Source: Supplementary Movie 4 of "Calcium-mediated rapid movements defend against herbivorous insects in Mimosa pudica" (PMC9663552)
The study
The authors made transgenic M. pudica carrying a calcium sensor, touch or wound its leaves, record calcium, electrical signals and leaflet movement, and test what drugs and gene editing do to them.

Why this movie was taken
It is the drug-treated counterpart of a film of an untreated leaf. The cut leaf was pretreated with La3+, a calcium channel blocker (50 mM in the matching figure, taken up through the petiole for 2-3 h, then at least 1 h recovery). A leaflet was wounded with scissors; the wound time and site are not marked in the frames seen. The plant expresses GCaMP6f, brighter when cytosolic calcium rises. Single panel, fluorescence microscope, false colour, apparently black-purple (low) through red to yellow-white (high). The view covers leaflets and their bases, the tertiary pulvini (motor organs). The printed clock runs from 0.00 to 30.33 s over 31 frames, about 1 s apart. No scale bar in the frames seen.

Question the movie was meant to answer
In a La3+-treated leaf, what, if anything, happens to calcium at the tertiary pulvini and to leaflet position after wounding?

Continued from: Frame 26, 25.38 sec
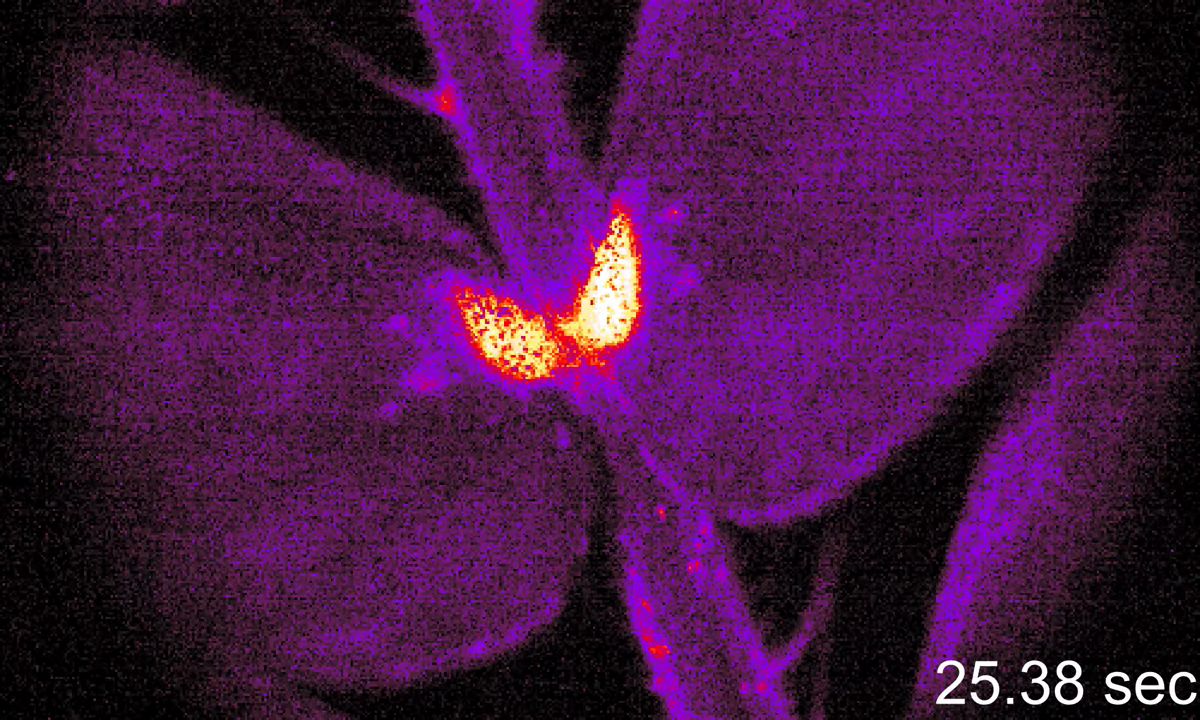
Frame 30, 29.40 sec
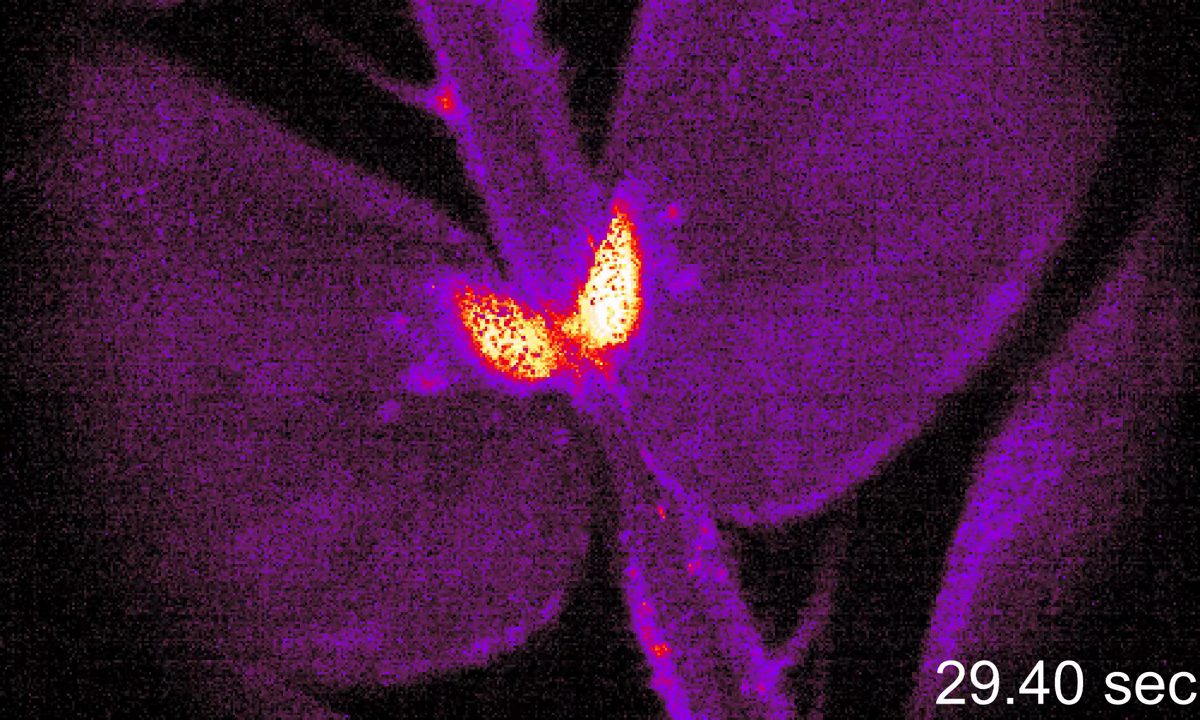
The motor organs stay at rest to within a second of the film's end. GCaMP6f in the left pulvinus shows only grain-scale flicker, the right one stays near saturation, and no front enters the rachilla or blades. The pair remains spread, so the motor cells have probably kept their turgor.

With so little film left, a cut still to come is improbable, because the movie was made to show what follows wounding. In the paper's untreated leaves the delay from cut to a nearby pulvinar response ranged from about one second to some fifteen, so a cut made early in the film, or just before it, has had time to act. The likeliest reading is that La3+ has prevented both the pulvinar calcium rise and the folding. Losing both together fits calcium acting upstream of ion and water release, but does not prove it, since La3+ could also stop the electrical signal or block other channels. The pulvinar signal has not visibly faded either, so sensor bleaching is unlikely to have hidden a large rise on the left.

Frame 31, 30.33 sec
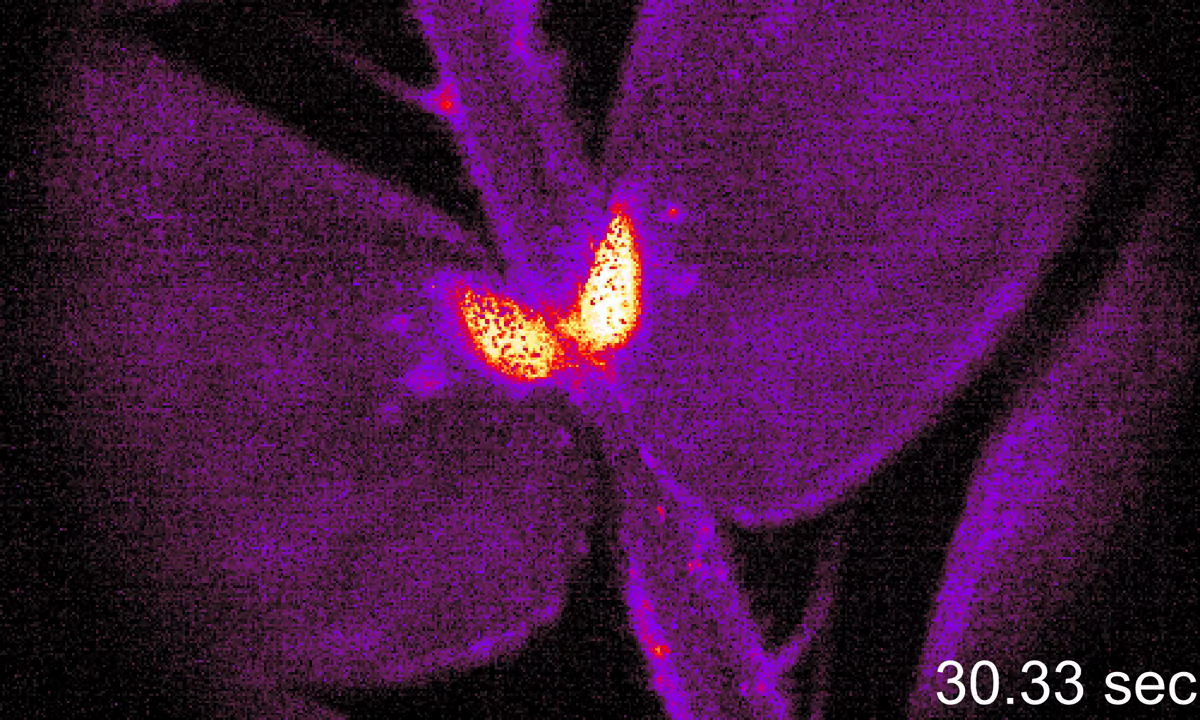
The motor organs finish the film as they began: GCaMP6f in both pulvini shows only grain-scale flicker over this last second, no front enters the rachilla or blades, and the pair is still spread. The right blade's outer margin shifts slightly, within its earlier wavering, so the motor cells have probably kept their turgor.

Across the frames examined, this pair shows neither a sustained calcium rise nor folding. If the cut fell within these 30 seconds, as the film's purpose implies, La3+ has probably kept the wound response from developing here, leaving the motor cells without the trigger to release ions and water. That agrees with calcium acting upstream of movement, but attributing the silence to the drug relies on the untreated counterpart responding. The film cannot show whether the block lies in long-distance signalling or in calcium entry at the pulvinus, nor exclude a response after it ends.

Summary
In *Mimosa*, a tertiary pulvinus moves its leaflet by turgor. In untreated leaves, other work shows that wounding sends electrical and calcium signals along the vasculature; when they reach the pulvinus, motor cells are thought to release ions and then water, folding the leaflet (PMC7284940). La3+ blocks calcium channels, though not exclusively.

In this treated leaf, the motor organs stayed in their resting state from 0.00 to 30.33 s. GCaMP6f was bright in both pulvini from the first frame and changed only by grain-scale flicker. No calcium front crossed the rachilla or blades in any of the 31 frames. The whole leaf slid slightly along the rachilla during the first five seconds and then lay still, without folding. The pair was still spread at 30.33 s, so its motor cells had probably kept their turgor. If the cut fell within this period or just before it, La3+ probably kept the response from developing, either at the pulvinus or along the signal's route.

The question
Nothing detectable happens: the pulvini show no sustained calcium rise and the leaflets do not fold. The 0.00, 6.08, 18.32, 24.36 and 30.33 s frames show this best. The left pulvinus gives the stronger calcium evidence, because the right one is near saturation and could hide a modest rise. A full response would not have been missed: in the paper's matching film of an untreated leaf, both pulvini saturate within about a tenth of a second, the leaflets start to fold about a tenth of a second later, and the glow lasts about two seconds.

The movie answers only partly. The outcome in view is clear, and the untreated counterpart does respond, but the wound's time and site are unmarked here. Untreated delays in the paper's other films range from about one second to some fifteen, so the response window is uncertain. Losing both responses fits calcium acting upstream of movement, but does not prove it or locate the block.

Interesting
1. The pulvini have a far stronger resting signal than the blades or rachilla, ending sharply at their borders, and they are brighter on the display than the resting pulvini of the untreated counterpart. This could reflect dense cytoplasm, promoter activity, autofluorescence, display scaling or, less likely, high resting calcium. The contrast within this leaf is certain, its cause is not. Test: image non-transgenic pulvini and a ratiometric calcium sensor, with and without La3+.

2. Small bright spots persist along the rachilla, one at the base of a hair-like projection. They could be autofluorescent walls or sensor-rich hair-base cells, perhaps with a touch-sensing role. Their persistence is clear; a sensory role is a guess. Test: compare non-transgenic hairs, then bend single hairs while imaging.

3. Pulvini, rachilla and blades slide together by about 4% of the length of the right pulvinus, fastest in the first second and nearly over by five. Such a decaying, shared shift suggests the leaf settling after a disturbance at or before the start, possibly handling or the cut itself; confidence is low. In a companion La3+ film, the scissors tug the leaf much farther and it comes to rest within a fraction of a second. Test: film the scissors with a synchronised wider camera, including mock cuts.

